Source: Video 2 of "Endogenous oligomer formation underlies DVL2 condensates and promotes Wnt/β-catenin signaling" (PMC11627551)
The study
The authors express full-length, truncated and mutated versions of human DVL2 in cultured human cell lines, and test which parts of the protein affect its assembly, its distribution in cells and Wnt/β-catenin signalling.

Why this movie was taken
It is one of two live-imaging movies of osmotic shock, a treatment used to challenge phase separation; the other shows full-length DVL2. Living U2OS cells were transiently transfected with GFP-1–418+CFR: DVL2 residues 1–418 (without the DEP domain, the rest of the C-terminus and a nuclear export signal) joined to a 58-amino-acid piece from the DVL2 C-terminus. Green is the GFP-tagged protein; there is no other marker. Culture medium was replaced with 50% hypo-osmolar phosphate-buffered saline, and images were taken every 15 s over the next 3 min at constant exposure (40x objective). Single panel; no clock or scale bar is visible in the frames checked. The file has more frames than the stated interval would give, so many may be repeats or blends.

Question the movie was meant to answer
Does the distribution of the GFP-tagged protein within the cells change during osmotic shock, and if so how and when?

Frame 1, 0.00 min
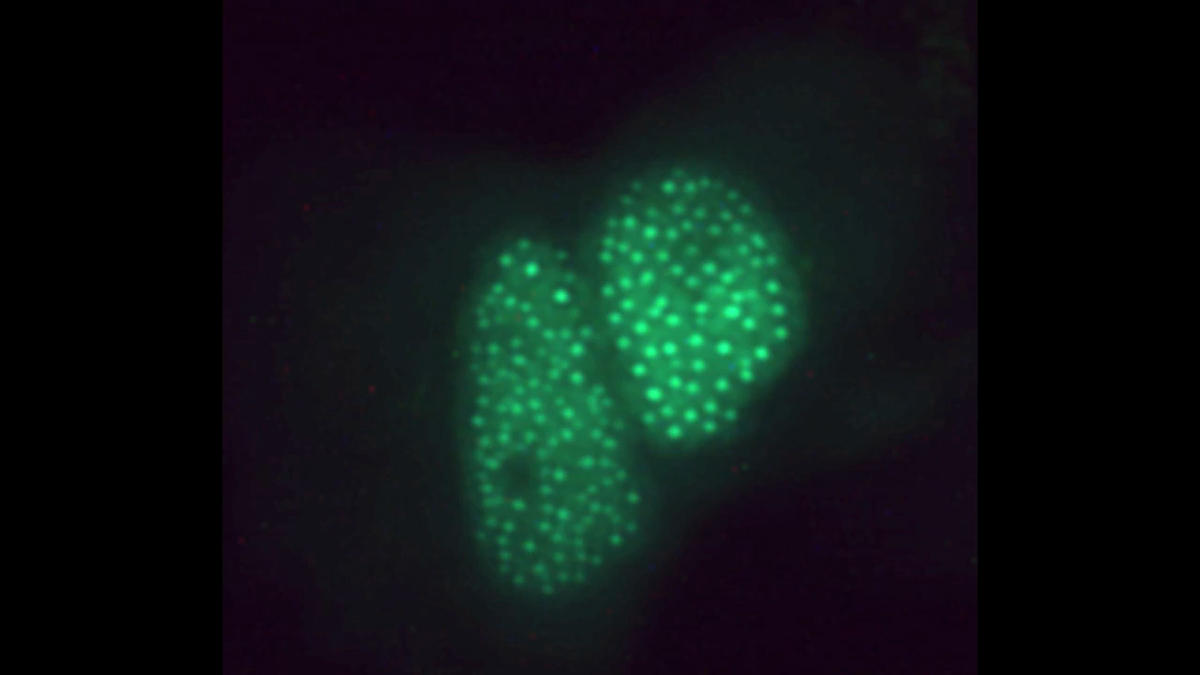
DVL2 relays Wnt signals by self-associating: in other work, its N-terminal DIX domain polymerises head to tail, and the resulting assemblies gather partners such as Axin at high local concentration. Full-length DVL2 typically forms puncta in the cytoplasm and shuttles through the nucleus. Here the construct keeps residues 1–418 plus a short C-terminal piece but lacks the nuclear export signal, so protein that enters the nucleus should tend to stay there.

That is apparently the state of these two neighbouring U2OS nuclei. GFP-1–418+CFR fills two smooth ovals, while the surrounding cytoplasm glows only faintly. With no DNA marker the nuclear identity is inferred, but a round region of weak signal in the longer oval is probably a nucleolus excluding the protein. Within each nucleus, the protein splits between dozens of small, roundish, well-spaced condensates and a dimmer, diffuse pool. The rounder nucleus has brighter puncta and a brighter pool, suggesting higher expression.

Hypo-osmolar saline should drive water into the cells, diluting protein, salts and crowding molecules. If weak, concentration-dependent contacts hold the puncta together, they should dissolve into the diffuse pool; stable aggregates should persist. Roundness alone cannot distinguish these.

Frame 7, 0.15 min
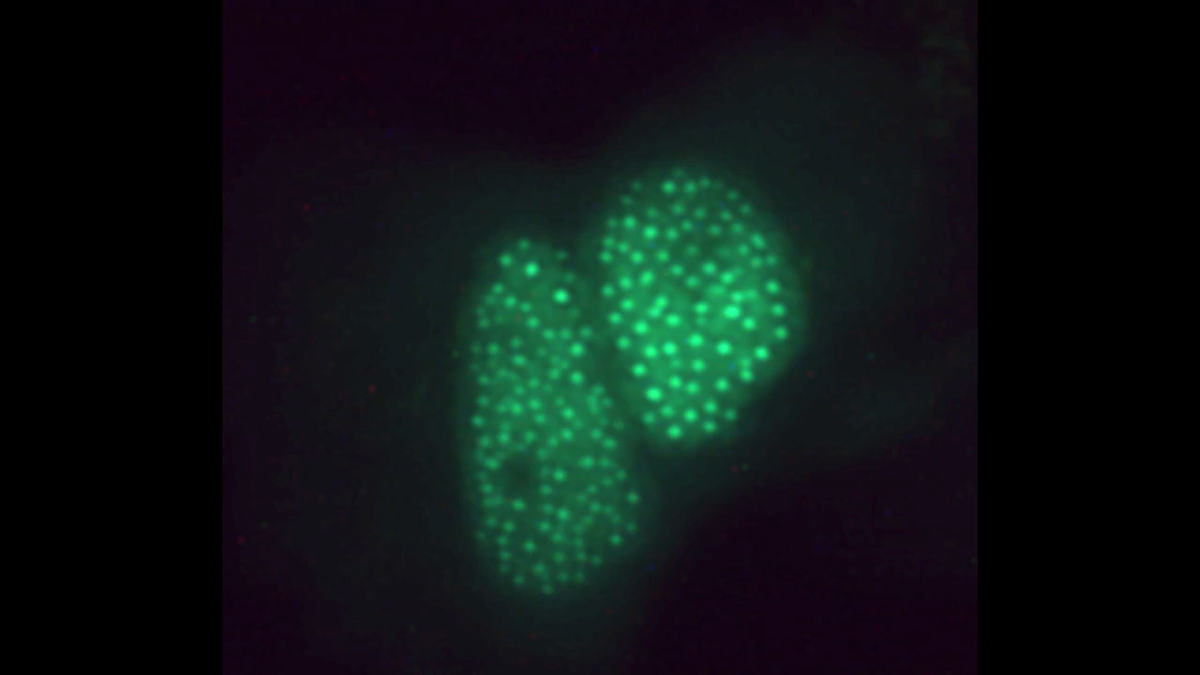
The condensates in both nuclei have not visibly responded: each GFP-1–418+CFR punctum keeps its place and brightness, the diffuse nucleoplasmic pool between them is no brighter, and neither nucleus has swollen. The probable nucleolus still excludes the protein, and the cytoplasm remains faint.

This says little about how stable the assemblies are. Images were taken every 15 s, so these nine labelled seconds are probably one exposure repeated. Even the lack of any jostling among the puncta, which small nuclear bodies in living cells usually show, fits a held image better than condensates locked in place. The frames also don't show whether the hypo-osmolar saline has reached the cells yet. This is therefore best taken as the starting state, and the first informative test will be the next distinct exposure: water entry should enlarge the nuclei, and weakly held condensates should then fade as the diffuse pool gains protein.

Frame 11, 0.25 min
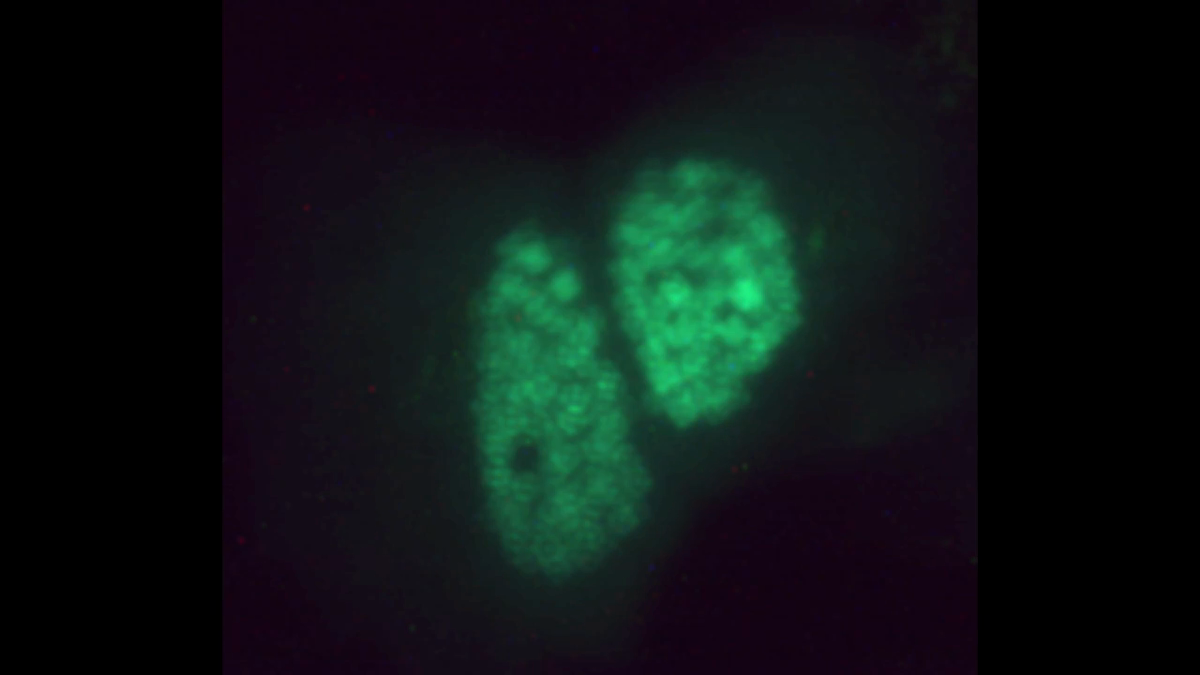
Nearly all the GFP-1–418+CFR condensates have come apart in both nuclei, and their protein has apparently joined the nucleoplasmic pool: sharp puncta are gone, the spaces between them are brighter, and the cytoplasm has gained no obvious signal, so leakage is an unlikely explanation. The change falls within one step between distinct exposures, probably 15 s or less. A focus shift may contribute, but defocus alone would not leave the nuclear borders and probable nucleolus crisper than before.

Such rapid dispersal suggests weak, reversible contacts rather than stable aggregates. Water entry probably lowered protein, salt and crowder concentrations below what assembly needs. The nuclei have not widened, however, contrary to the enlargement I predicted: their outlines contract, by roughly 5–8% in area, and both shift together by about a twentieth of the longer one's length, while debris beside the cells stays put. The cells are probably changing shape under the new medium, and swelling in height would be missed.

The pool is mottled, perhaps because compact chromatin excludes protein. The two brightest condensates at the tip of the longer nucleus have become broad patches about twice as wide, so they may be spreading and incompletely dispersed, or lie outside the level now in focus.

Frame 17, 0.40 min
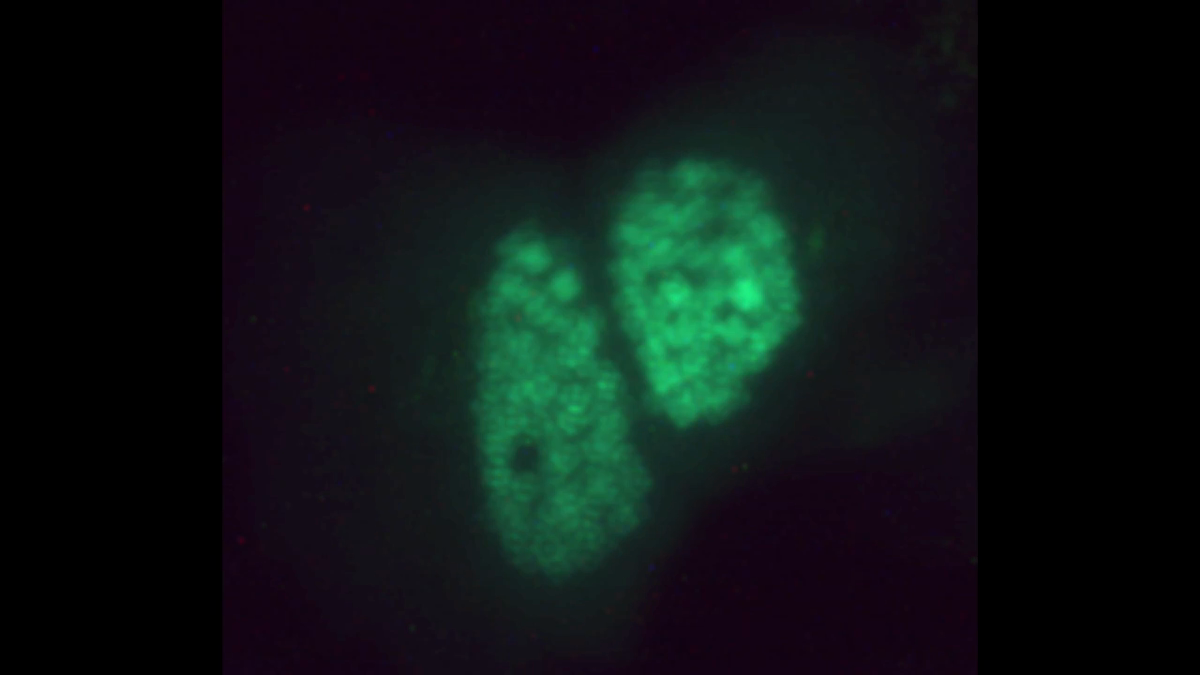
GFP-1–418+CFR stays dispersed through both nuclei, with no visible change over these nine seconds: no puncta re-form, the broad bright patches neither fade nor sharpen, the probable nucleolus still excludes the protein, and the cytoplasm stays faint. Even the fine mottling of the pool is the same in every detail. Freely diffusing protein in living, osmotically stressed nuclei would be expected to shift at least slightly, so this is probably the same 15 s exposure held, as before the shock, rather than evidence that dispersal has reached a steady state.

The interval therefore cannot show whether the patches are condensates still dissolving or protein retained in chromatin-poor spaces. The next distinct exposure should help: remnants should keep fading into the pool, whereas patches set by nuclear architecture should persist. Any return of sharp puncta would suggest that the cells are recovering their volume or that the protein is reassembling despite dilution.

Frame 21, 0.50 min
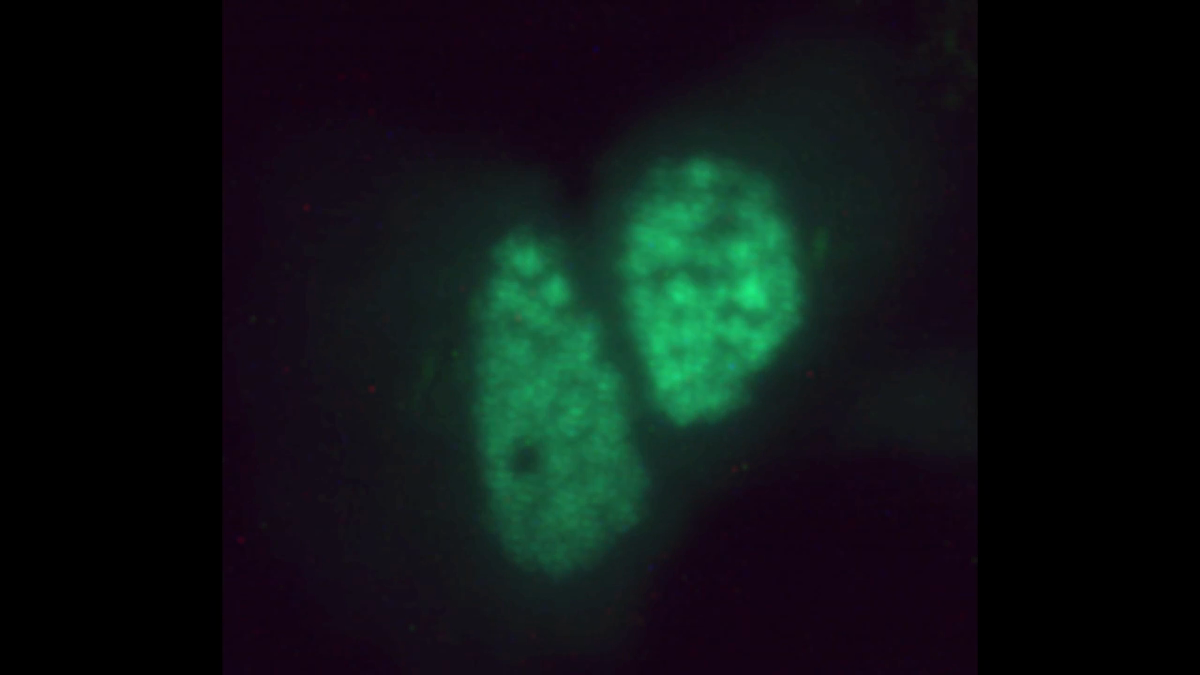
GFP-1–418+CFR stays dispersed in this newly distinct exposure: no sharp puncta return in either nucleus, so neither reassembly nor volume recovery is evident. The fine mottling softens, especially in the longer nucleus, as the protein appears to spread more evenly. The probable nucleolus has also blurred, however, so a focus change or frame blending could explain much of this smoothing.

The broad bright patches and darker gaps in the rounder nucleus, and the paired patches at the tip of the longer one, largely persist. That favours retention in chromatin-poor spaces over remnants dissolving at the earlier speed, though slowly dissolving remnants remain possible.

The nuclei move slightly apart where they face each other, the rounder one narrowing a little, and a cleft between the two cell bodies becomes clearer. Water entry may be reshaping the cells and displacing the nuclei, perhaps with swelling in height, but the nuclei still do not widen. The cytoplasm remains faint; the slight haze between the nuclei could be out-of-focus nuclear light rather than exported protein.

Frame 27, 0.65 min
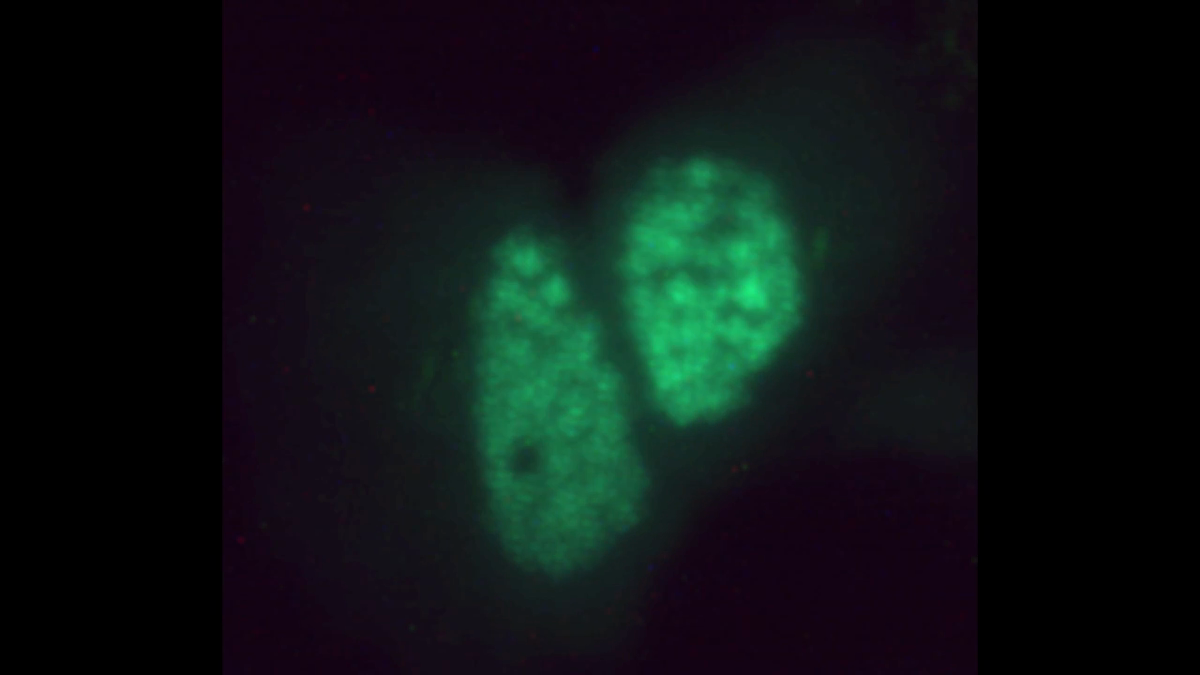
GFP-1–418+CFR stays dispersed in both nuclei with no visible change: no puncta re-form, the broad bright patches and the probable nucleolus keep their outlines, neither nucleus moves or widens, and the cytoplasm stays faint. As in the earlier static stretches, even the finest mottling is preserved, so this is probably one exposure held on screen and adds no new evidence that dispersal has reached a steady state.

The hold does settle one point. I suggested that frame blending might explain the softer mottling at 0.50 min, but a transitional blend should have resolved by now, and it has not. The softening therefore belongs to the exposure itself, leaving either a small focus shift, perhaps as the cells change height while taking up water, or a real evening-out of the protein within the nucleoplasm. The blurred nucleolar edge still makes focus the safer reading.

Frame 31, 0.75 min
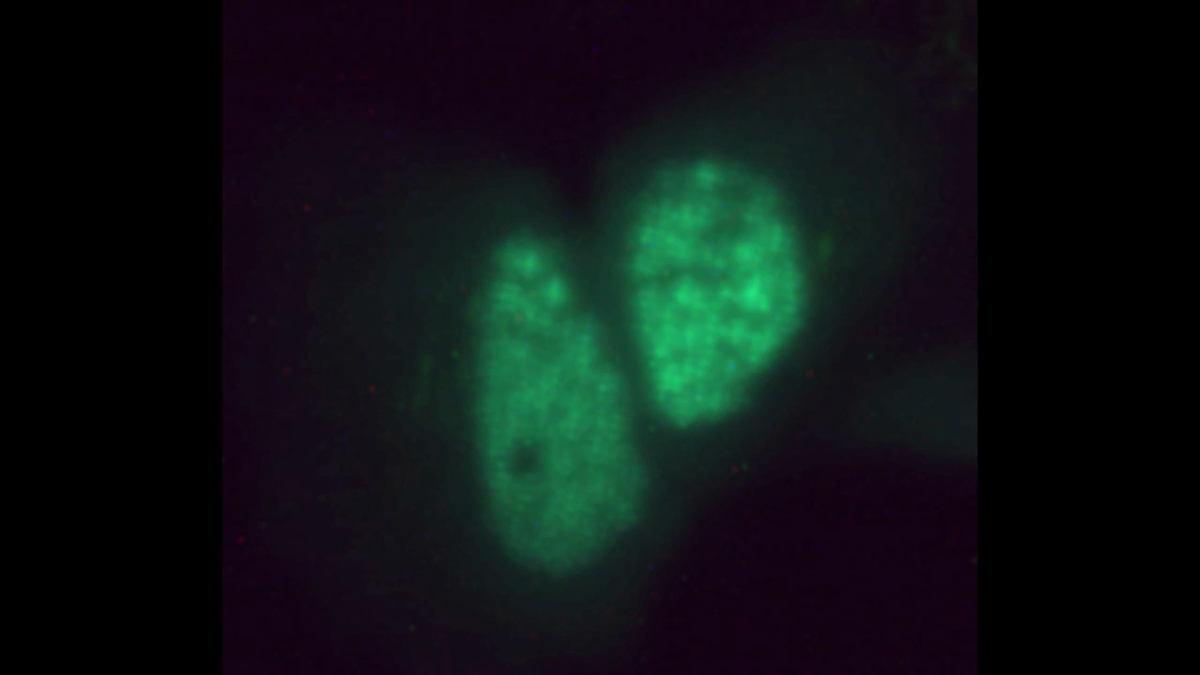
GFP-1–418+CFR stays dispersed in this new exposure and seems to be evening out further, with no sharp puncta returning half a minute after the condensates came apart. The main loss was therefore fast, within one interval, and what follows is slow and small. In the longer nucleus the mottling smooths again, and the paired patches at its tip shrink and dim a little; in the rounder one the broad patches hold their places but stand out slightly less. This makes slowly dissolving remnants somewhat more plausible than I judged at 0.50 min, though the fixed dark gaps still point to nuclear architecture, probably compact chromatin. A continuing focus drift could also soften all of this.

The rounder nucleus again draws away from its neighbour along their facing sides, narrowing slightly, and its outline becomes smoother. Water entry may be rounding the cells and lifting the nuclei, but swelling is still not shown. The cytoplasm gains no clear signal.

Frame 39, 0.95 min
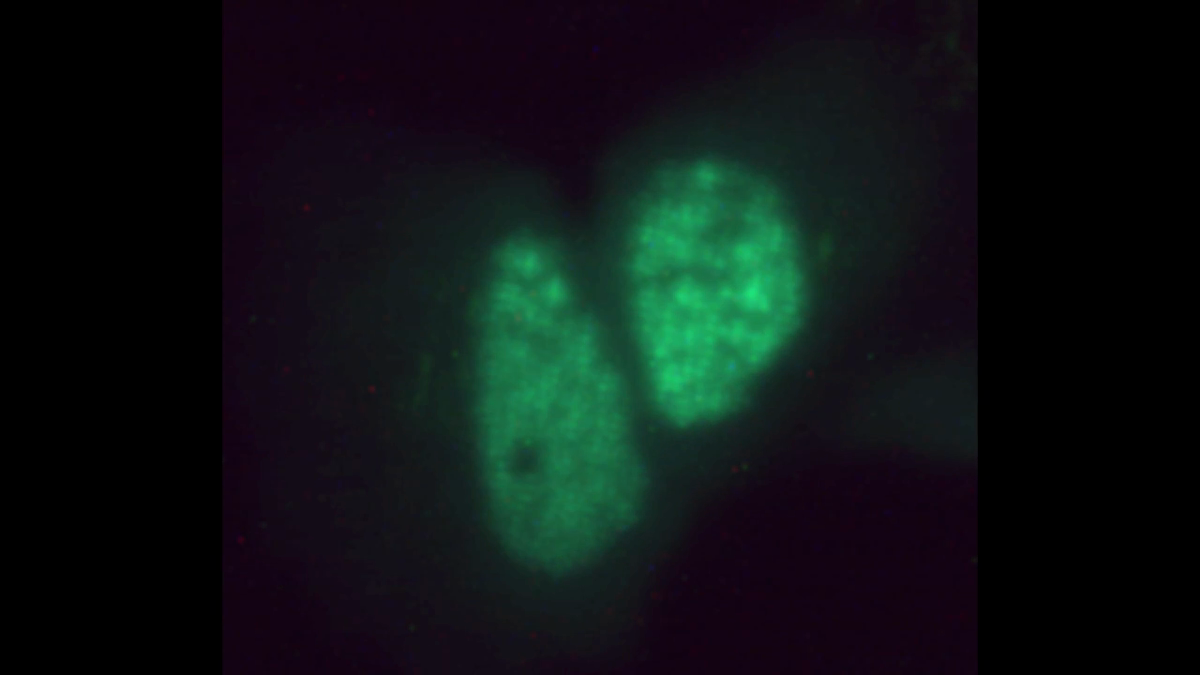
GFP-1–418+CFR remains dispersed through both nuclei, with no visible change over these 12 seconds: no puncta re-form, the paired patches at the tip of the longer nucleus and the broad patches in the rounder one keep their shape and contrast, the probable nucleolus still excludes the protein, and the cytoplasm stays faint. Because even the fine mottling is unchanged, this is probably one exposure held until the next 15 s time point, so it is not independent evidence that the protein has stopped redistributing.

The hold does show that the further smoothing and the wider gap between the nuclei at 0.75 min were not a passing blend between exposures. It cannot separate slow dissolution of remnants from focus drift as the cells take up water. If dissolution is the cause, the patches should keep fading in the next distinct exposure while the nucleolar edge stays equally sharp; if focus is, both should soften together.

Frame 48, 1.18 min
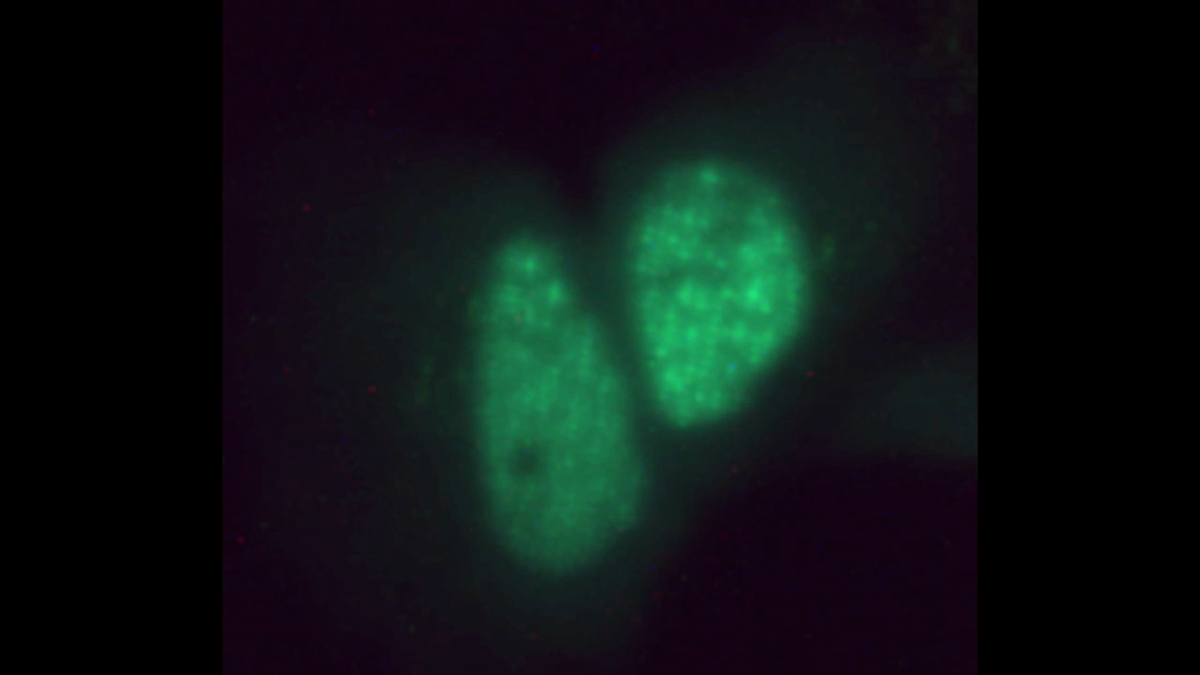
GFP-1–418+CFR stays dispersed in this new exposure, nearly a minute after the main collapse of the condensates, and the mottling of the pool is thinning further. In the rounder nucleus the broad patches lose breadth and contrast, resolving into finer specks on a more even pool. The paired patches at the tip of the longer nucleus shrink to small spots that still stand out about as strongly from their surroundings. These specks sit within the earlier patches, so they do not look like condensates re-forming. The step comes early in the interval, and little changes afterward.

The test I set gives a mixed answer. The probable nucleolus and nuclear borders soften too, so focus contributes, perhaps as the nuclei rise or thicken with water entry. Simple blur should not narrow patches into specks, however, so either slow loss of remnants continues or a different level of the nucleus is now in view. The persistent dark gaps still suggest chromatin shaping the pool. Neither nucleus visibly widens, and the cytoplasm gains no clear signal.

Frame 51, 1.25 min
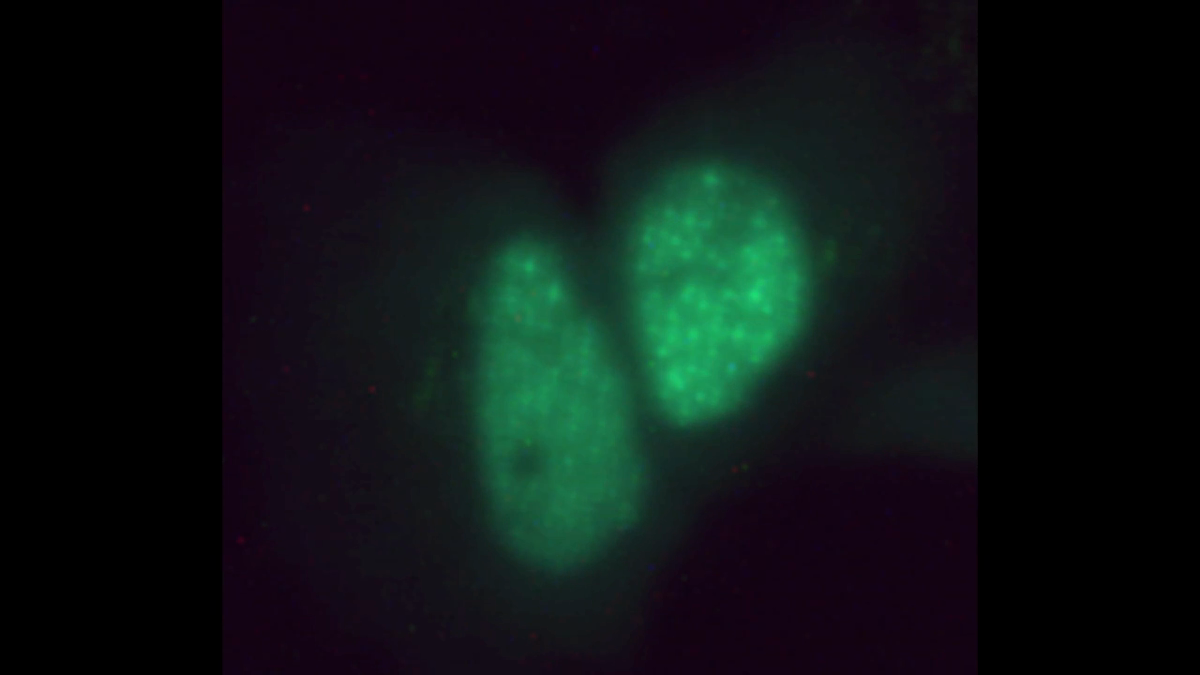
GFP-1–418+CFR specks stand out more clearly in this new exposure, about a minute after the condensates came apart, but mainly because the protein around them is evening out. In the rounder nucleus the irregular patches smooth away and leave rounder, more separate specks. The two spots at the tip of the longer nucleus stay compact and lose a little brightness, while the rest of its pool is more even. All of this is much fainter than the starting puncta, and most protein remains dispersed.

Reassembly would look similar at first glance, but most of these specks already occupied the same places in the previous exposure, and they do not rise further above the pool. They are therefore more likely small residual assemblies exposed as the mottling fades. The probable nucleolus and nuclear borders soften while the specks do not, so a slightly different nuclear level may also be in view. Brighter specks with a dimming pool would still be needed to support reassembly; the nuclei show no clear size change either way.

